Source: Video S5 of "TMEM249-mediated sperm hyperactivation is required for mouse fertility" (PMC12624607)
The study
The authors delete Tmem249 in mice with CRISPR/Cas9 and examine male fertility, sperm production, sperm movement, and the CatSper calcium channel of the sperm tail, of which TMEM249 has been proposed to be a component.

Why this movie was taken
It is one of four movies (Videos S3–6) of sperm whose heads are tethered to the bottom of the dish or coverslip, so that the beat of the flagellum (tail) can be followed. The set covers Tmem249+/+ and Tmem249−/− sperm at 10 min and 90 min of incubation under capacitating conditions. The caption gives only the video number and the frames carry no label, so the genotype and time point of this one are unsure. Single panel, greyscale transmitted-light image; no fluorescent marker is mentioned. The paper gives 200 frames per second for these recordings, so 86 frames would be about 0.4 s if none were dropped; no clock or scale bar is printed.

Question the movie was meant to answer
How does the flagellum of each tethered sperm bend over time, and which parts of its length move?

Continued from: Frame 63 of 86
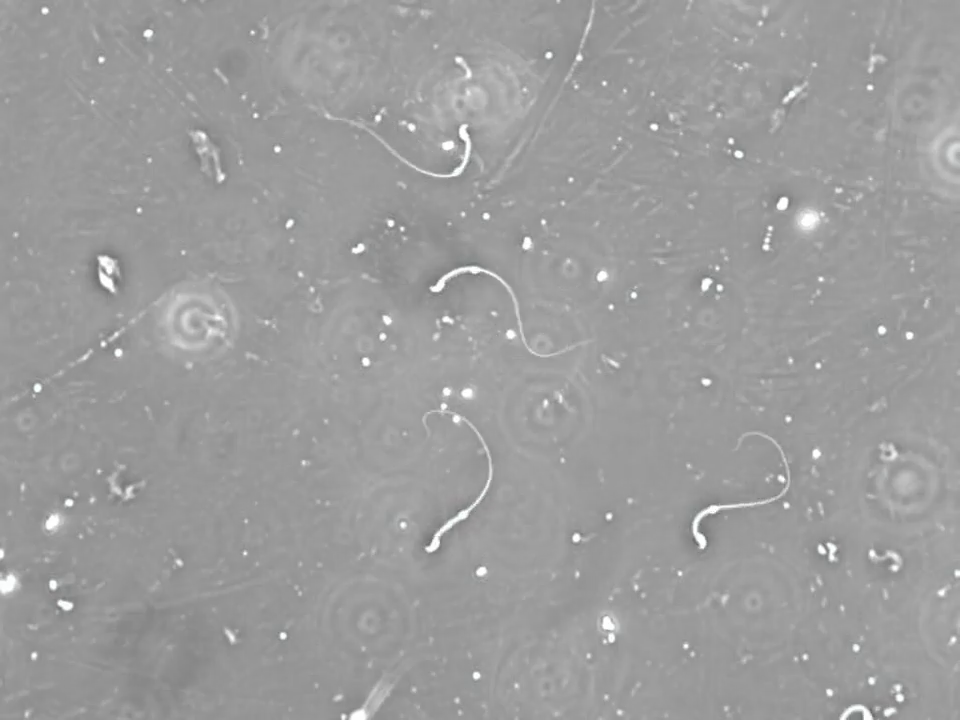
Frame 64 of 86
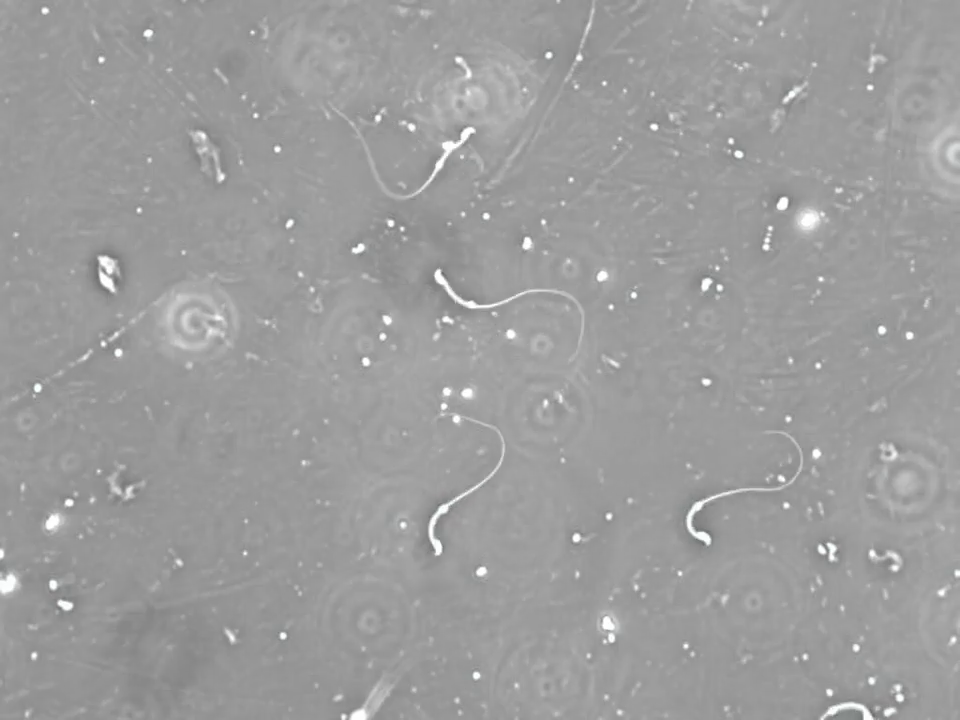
The lower-left axoneme now makes its pending switch, entering the prolonged side of its beat. Its midpiece goes from nearly straight to curled, while the bend ahead tightens and shifts outward as the proximal principal piece straightens behind it. The reversed phase began at frame 60, so it again lasted only about 4 frames, as in the previous cycle. This supports a repeatable, lopsided rhythm within the cell.

The central axoneme also switches sides. Its midpiece swings from arched to oppositely curved and the tethered head pivots, while the former proximal bend now occupies the outer principal piece and the older bend has left the tip. In the upper sperm, the midpiece uncurls and straightens as its bend moves outward.

The right-hand sperm only deepens its hook and advances its bend slightly. Such uneven change probably reflects different beat phases, with drag and elastic resistance slowing a fully curled midpiece. All four proximal tails still bend; genotype remains open.

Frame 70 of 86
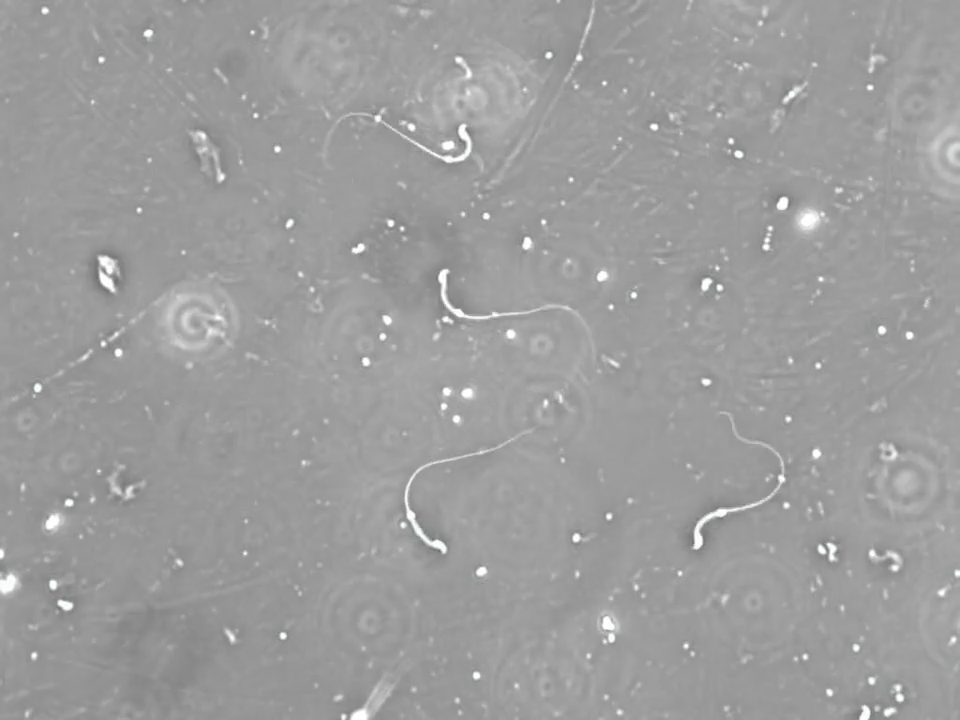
The four flagella share one bath but keep separate rhythms, so the differences probably lie within each cell (its ATP, calcium or pH) or in how its head is held. While the lower-left axoneme spends the whole interval on the prolonged side of its beat, the central one completes a full cycle. Its midpiece arches over at 66, hooks tightly by 68, straightens at 69 and by 70 has nearly its frame 64 shape, supporting the six-frame estimate.

The lower-left curl spreads past the junction as the older bend runs off the tip, but its midpiece has not yet reversed. Its last reversal suggests the next near frame 78.

The right-hand axoneme lets its hook travel outward, reverses at 68–69, then curls back at 70, about 8 frames after its previous switch. That brief reversed phase supports its lopsided beat. The upper midpiece arches one way, then hooks the other. No proximal tail stiffens, leaving genotype open.

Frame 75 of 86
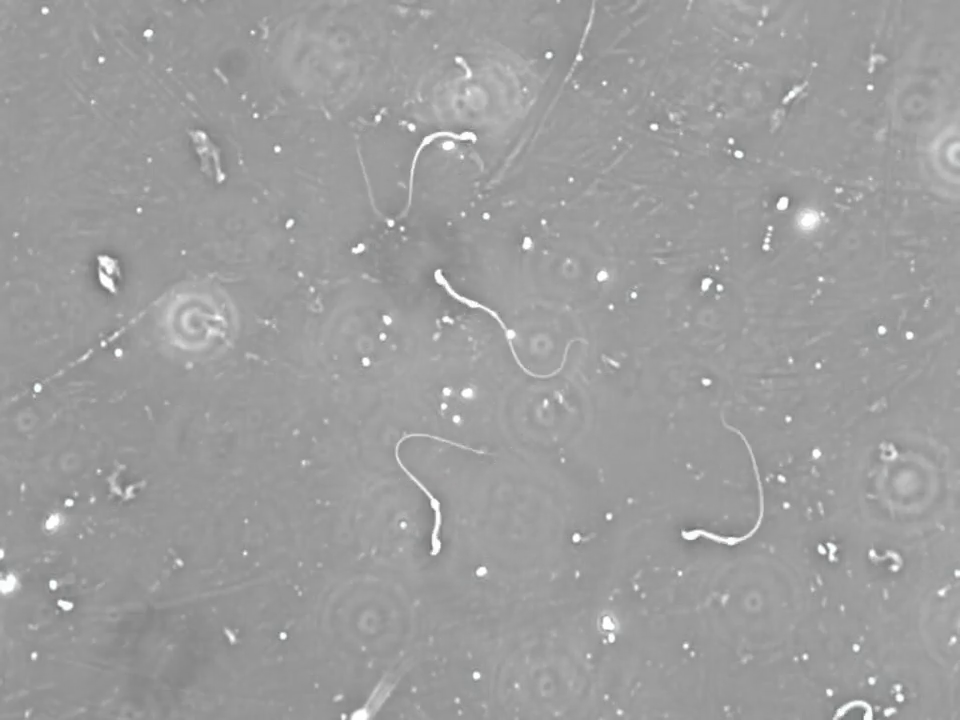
The central axoneme stops making deep hooks and returns to quick, shallow beating, so its switching is less regular than the six-frame estimate implied. Its midpiece straightens at 71, arches slightly at 72 and curls back at 73, and the tail then repeats these shapes 3 frames on: 73 matches 70, 74 is a looser return toward 71, and 75 closely matches 72. Switching sooner would leave less time for a deep curl and fit several short bends on the tail, as at 74. With only three views per cycle, bends cannot be followed one by one, so the true rate stays uncertain.

The lower-left flagellum holds its prolonged side until 74, then brings its midpiece upright and begins to curve it the other way by 75. The switch starts slightly before my forecast, and the principal-piece bend sharpens as before.

The upper midpiece uncurls slowly, then swings over at 75. The right-hand one reverses at 74, roughly 6 frames after its last reversal. Every proximal tail still bends, leaving genotype open.

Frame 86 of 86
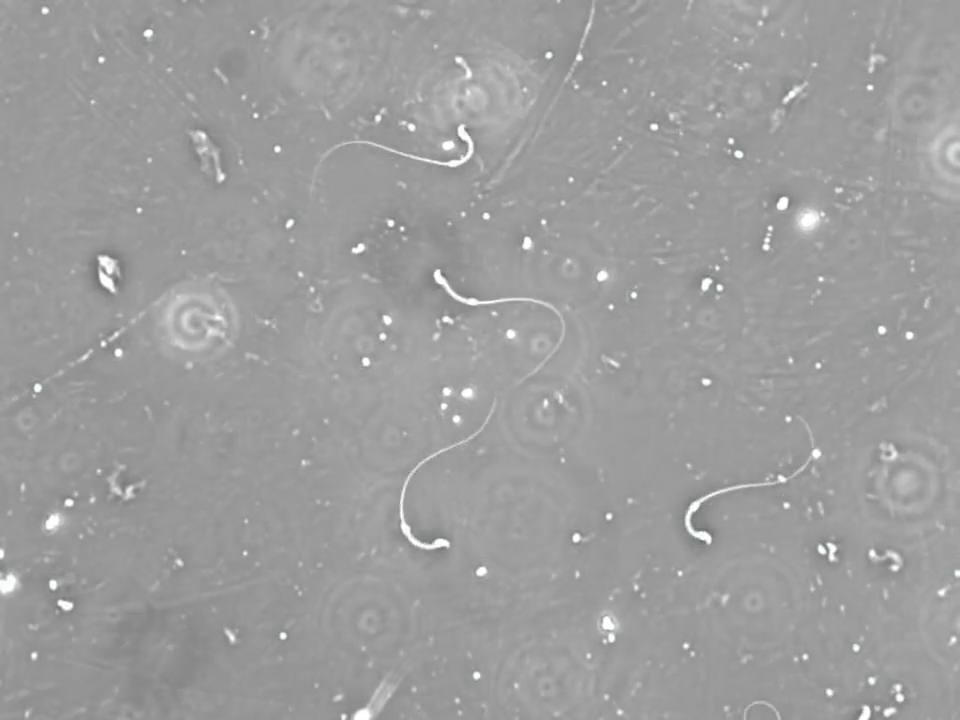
The lower-left axoneme repeats its lopsided cycle to the end. Its midpiece is fully reversed at 77, about 17 frames after the reversal at 60, straightens by 79 and curls back from 81. By 86 that curl has spread past the junction as the older bend leaves the tip. Its cycle has been 16–18 frames since the reversal at 25, after a longer first one. So repeatable a rhythm points to sustained one-sided control of its dyneins, though a tether effect remains possible.

The right-hand sperm also keeps time, returning to its shallow reversed shape at 82, 7 frames after 75. The upper midpiece holds a gentle arch while small bends run along its outer tail, as it did around 14–21, then hooks the other way by 86. The central sperm keeps up quick, shallow beats of about 3 frames until 81 (76 and 79 match, as do 75 and 78), its midpiece staying on one side. It then reverses into a tight hook at 84 and is back by 86, so it still switches between shallow and deep bending.

No proximal tail stiffened in this short recording. That argues against the rigid proximal tail reported in capacitated CatSperζ-deficient sperm [PMC5362262], but early mutant or normal sperm could both look like this.

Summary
Each tethered mouse sperm drives its tail by sliding axonemal microtubule doublets with dynein. Switching activity between the axoneme's two sides probably makes the alternating bends. In all four analysable cells, the midpiece bends first and the bend passes along the principal piece to the tip, while the head mostly pivots.

The cells keep separate rhythms through the 86 frames. The lower-left axoneme is slow and lopsided: its midpiece holds one curve for most of a cycle, then reverses briefly (around frames 24–28, 41–45, 60–63 and 75–79), every 16–18 frames after a longer first cycle of about 25. The right-hand sperm repeats every 6–9 frames, usually near 8, with deep curls one way and shallow reversals the other. The upper sperm takes about 9–10 frames, but twice holds a gentle arch (14–21 and 75–84) while small bends still run along its outer tail. The central sperm alternates between runs of shallow bends about 3 frames apart and single deep hooks. At 200 frames per second these would be about 12, 25, 20 and over 60 beats per second, above the roughly 3–9 reported for free-swimming mouse sperm [PMC4354980]. Step sizes also rise and fall together in independent cells, so frames are probably missing and true rates are probably lower.

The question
The movie clearly answers which parts of each tail move: the midpiece and the principal piece both bend actively. Bends start proximally and travel outward, best followed in frames 60–64, and every midpiece reverses. In the right-hand cell the midpiece is leaning over at 39, nearly straight at 51 and hooked at 64; no proximal tail stays rigid. Bend timing is answered in frames only, because the time base is doubtful, fast reversals are blurred and some tips leave focus.

The movie does not itself show what TMEM249 or CatSper does. In Video S6 of the same set, several tails hardly bend, and three beating cells sweep the proximal tail through about 65–105°, against 120–180° here; Video S3 overlaps both. In other work, capacitated wild-type sperm gain deep, asymmetric beating and sperm lacking TMEM249 (CATSPERθ) do not [PMC10055175]. The deep, lopsided beats here therefore best fit capacitated Tmem249+/+ sperm, but that is a guess, as neither movie is labelled and normal or early mutant sperm at 10 min cannot be excluded.

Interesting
1. Lopsidedness does not require a slow beat. The lower-left and right-hand flagella both favour one side, yet one cycles about twice as fast. Calcium may set asymmetry while ATP, cAMP or tethering sets rate. The difference is clear; the cause is a guess. Pair calcium imaging with curvature tracing, relating the favoured side to the head hook, and vary ATP supply or tether position.

2. The central flagellum has two ways of beating: quick shallow bends (25–39 and 70–81) and deep hooks (around 40–42, 50–51, 62, 68 and 84). One axoneme may switch between fast shallow and slower deep bending within a few beats, perhaps as local calcium fluctuates. The alternation is clear, its cause unknown, and the fast rate may be undersampled. Recording at 500–1000 frames per second with a calcium reporter would test it.

3. The upper flagellum keeps its outer tail moving while its midpiece holds an arch, so distal bending can continue when proximal reversal pauses. Dyneins along the tail may be controlled partly by region, or the tether may load the midpiece. The pauses are fairly secure, their source unknown. Re-tether the same cell and follow it from 10 to 90 min.

